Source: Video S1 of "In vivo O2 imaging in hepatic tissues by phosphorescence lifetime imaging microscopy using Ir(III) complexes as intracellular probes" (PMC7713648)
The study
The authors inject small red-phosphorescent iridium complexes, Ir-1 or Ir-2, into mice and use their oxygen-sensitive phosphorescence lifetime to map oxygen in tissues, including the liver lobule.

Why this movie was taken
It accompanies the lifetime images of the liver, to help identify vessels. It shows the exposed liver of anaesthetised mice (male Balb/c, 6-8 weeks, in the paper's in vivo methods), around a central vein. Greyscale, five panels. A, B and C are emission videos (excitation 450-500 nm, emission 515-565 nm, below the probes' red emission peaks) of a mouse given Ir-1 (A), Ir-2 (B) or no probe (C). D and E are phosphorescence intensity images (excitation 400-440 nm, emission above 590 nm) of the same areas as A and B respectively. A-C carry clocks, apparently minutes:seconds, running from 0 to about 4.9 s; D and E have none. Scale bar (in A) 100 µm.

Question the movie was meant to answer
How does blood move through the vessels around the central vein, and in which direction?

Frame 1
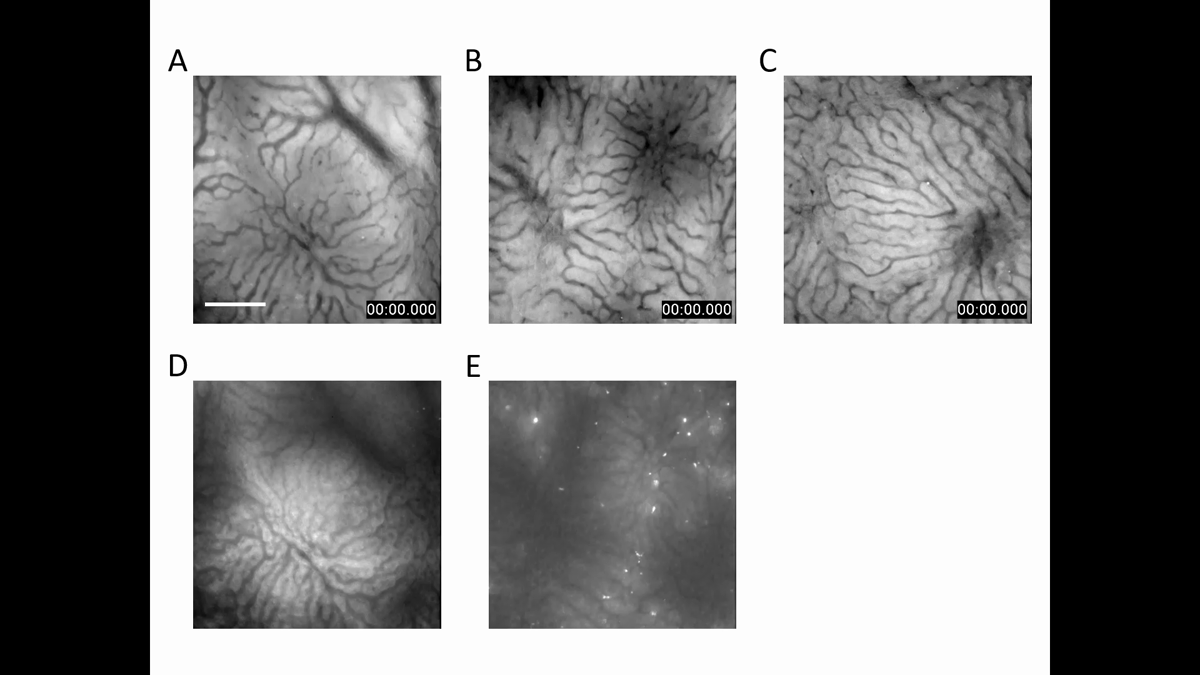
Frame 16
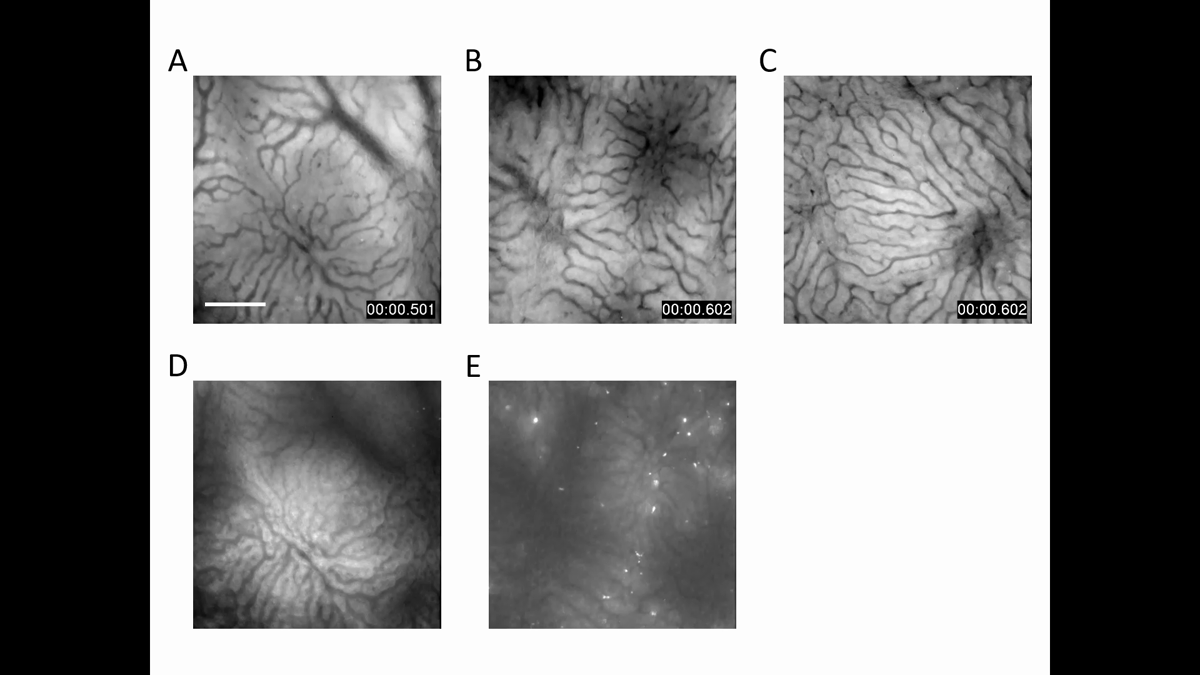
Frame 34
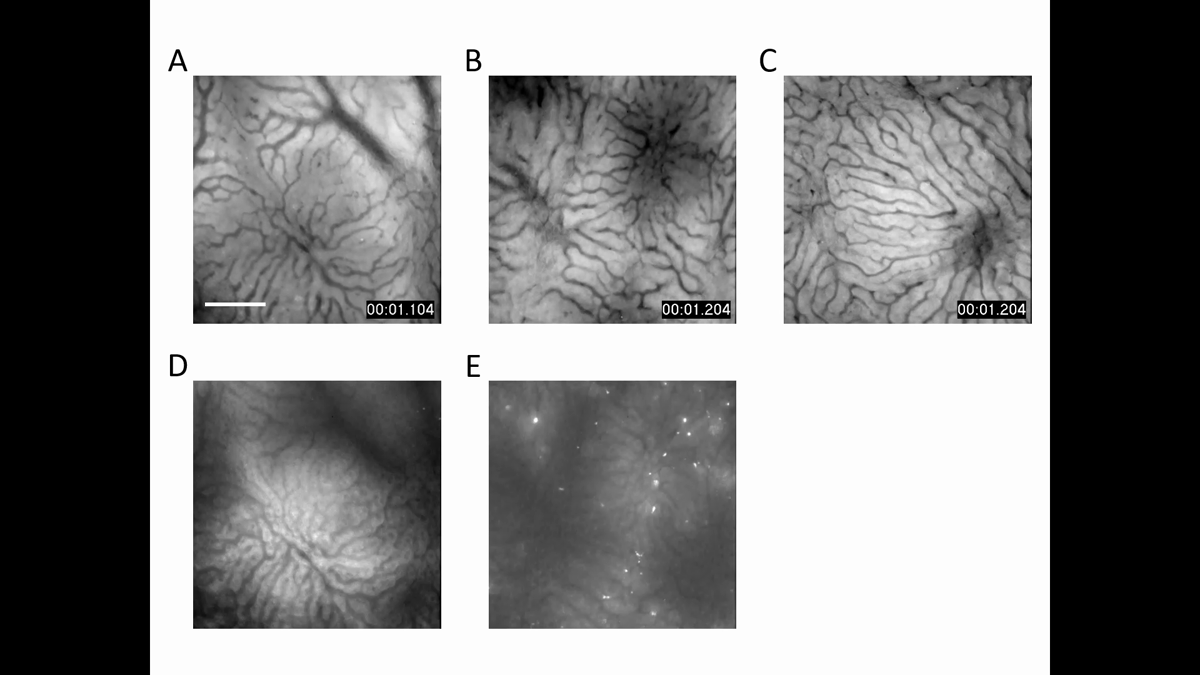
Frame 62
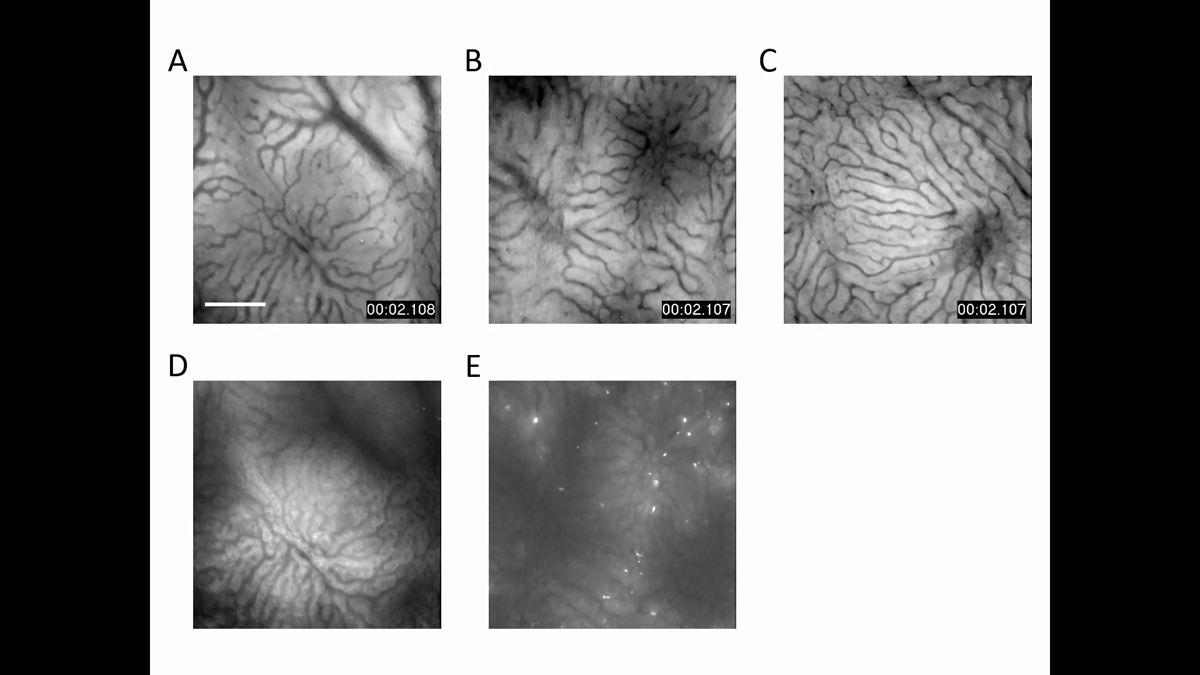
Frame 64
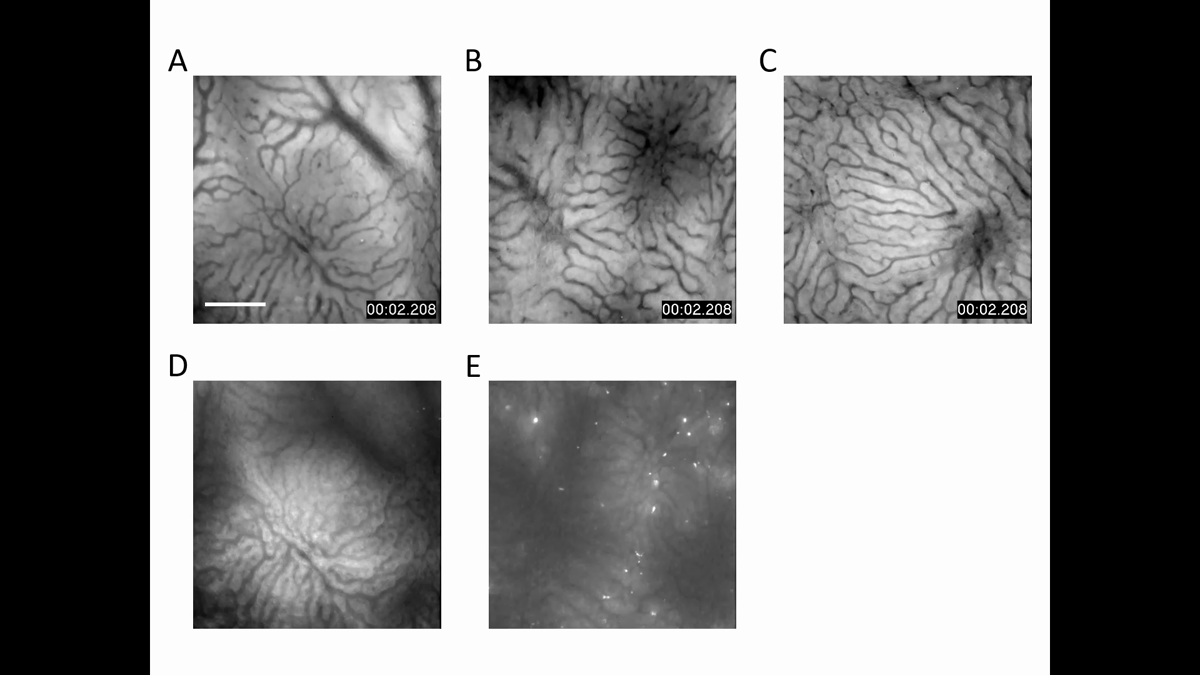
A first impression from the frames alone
A nearly stalled sinusoid refills with red cells within about a second while its neighbours keep flowing. Seen: the upstream limb is pale and holds one dark bead creeping at about 10 µm/s until about 2.1 s. It then darkens by about 2.5 s, and the pale stretch ahead moves into the hub by about 3.8 s at roughly 50 µm/s. Other sinusoids in the same field carry bands at about 60-70 µm/s throughout, and this change does not follow the 0.47 s blur. Established: single sinusoids in other livers flow intermittently, and leukocytes can plug them. Inference: a leukocyte, a transient narrowing by an endothelial or stellate cell, or uneven red-cell splitting at the upstream branch held red cells back. Each would starve a strip of pericentral hepatocytes of oxygen for seconds, a fluctuation that a slow lifetime map would average away. This is one event, and the later showings are replays.

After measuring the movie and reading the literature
One liver capillary refills as another nearby pales
In one mouse liver, one tiny blood channel that was almost stopped filled with red cells within about a second, while a channel about 60 µm away lost its red cells and slowed; whether blood was re-routed between the two is not settled.

First, what is missing or came out against the wider claim. This is 1 event in 1 mouse. No test here can show a shared feeder, a plug, a narrowing or an oxygen effect. A check for coincidence found 3 of 60 variable sites in panel B mirroring the arch at r=-0.85 or below, and 2 of those 3 lie elsewhere in the field. So the mirrored partner is not unique, and I lowered re-routing to about even odds.

What is seen. Panel B shows sinusoids around a central vein, with red cells dark. An arching sinusoid begins pale, with one dark bead almost still. The bead accelerates and reaches a confluence at about 1.8-1.9 s; the limb behind fills by about 2.3 s. A pale gap, usually 10-17 µm, lingers at the confluence and then runs to the hub at about 63 µm/s. Drift is 0.4 px or less. The reported refill is therefore real.

Two parts of the report change. The hub channel was not starved beforehand: it was dark and moving at 35-40 µm/s, supplied by another inlet. As the arch fills, that inlet slows and pales, and the first stretch of outlet dips to about 20 and then rises to 50-60 µm/s. Cells farther down kept moving at 30-35 µm/s. So the channel changed its red-cell source at the confluence.

Nor did all neighbours keep flowing. The 5 more distant sinusoids measured did. But 3 of 3 connected segments about 60 µm away slowed to 0-10 µm/s, and their feeding limb lost its red cells between 1.7 and 2.4 s and stayed pale. Wall texture limits those last speeds. The limb mirrors the arch (r=-0.92; -0.90 with sharpness removed). Strong mirroring is commoner among near pairs (4 of 283) than far ones (2 of 1480), but pairs are not independent and none passes -0.9.

Re-routing through a branch out of focus fits, as does coincidence or a broader flow change. The bead was already speeding up before the other limb paled. A leukocyte in the pale gap cannot be told from plasma.

The paper's liver figures are static or minutes apart, and the text and supplement passages use the movie only for flow direction. The nearest opened paper, PMC12340613, suggests redistributed flow around cortical stalls. Intermittent sinusoidal flow is classical from memory. Only a single liver example remains new. Labelled plasma and leukocytes at 100 frames/s, with depth, would decide.

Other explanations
These concern two questions, so they do not sum to 100%.
Link between the two limbs: 1) coincidence of two separate ordinary flow changes, about 30%: 5 of 60 sites track the arch inversely at -0.7 or below, and panel C shows many persistent steps. 2) a wider pressure or flow change acting on several places in the field, about 17%: explains the distant anticorrelated sites; against, 5 of 5 measured distant sinusoids show no common slowing or stop. 3) focus, depth or drift, about 3%: drift 0.4 px or less, material moves along channels.
Trigger: 1) uneven red-cell splitting with nearly balanced pressures and no plug, about 45%: gradual acceleration, several inlets. 2) leukocyte plug released or lodged, about 35%: compact pale gap lingering, lasting pale stretch; against, no label and a plasma gap looks the same. 3) endothelial or stellate narrowing, about 10%: no lumen change can be resolved. None of the three was tested.

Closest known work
Nearest opened: PMC12340613 (passages), mouse cortex capillary stalls with lifetime oxygen imaging; a few other capillaries raised flux during a stall, which its authors suggest could be redistributed flow, and stalls dropped oxygen quickly. Same: stall with possible redistribution. Differs: brain, oxygen measured. What is left as new here is only a single liver example with a change of inlet at a confluence and a possible mirrored partner.
PMC7351228 (passages): liver sinusoid network model; proposes transient clogging by erythrocytes could even out time-averaged flow. No measured transient.
PMC2410252 (passages): counts perfused sinusoids and adherent leukocytes after acetaminophen; no seconds-scale switching in what was read.
PMC7527534 (passages): liver intravital review; nothing on switching in what was returned.
MacPhee, Schmidt and Groom 1995, intermittence of flow in liver sinusoids: from memory, not found in search, not opened; a lead only, and it may already cover this.
PMC2750163, PMC1550823, PMC3932198, PMC6750893: abstracts only.

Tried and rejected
Focus or drift as cause: rejected. Whole hub channel stalled at the start: rejected. Dark bead as a leukocyte: unlikely, since red cells are the dark absorbers (inference). Claim that the mirrored pair is unique in the field: rejected, 2 other distant sites reach -0.86 and -0.89. The earlier ranking of the pair as strongest paling and darkening in B stands, but its early-versus-late comparison favours mid-movie steps, so it is weak evidence for shared timing; in a check only 1 of 60 B sites is a clean step inside 1.6-2.5 s. Backward flow in a side limb (57,121), -40 µm/s, r 0.51 versus 0.38: weak, not claimed. First A/C comparison failed to find the known B event and was discarded; panel A in a check is dominated by drift (39 of 386 near pairs at -0.9 or below). Not run: direct view of the hidden feeder, leukocyte or plasma label, lumen width, oxygen; the file cannot supply them.

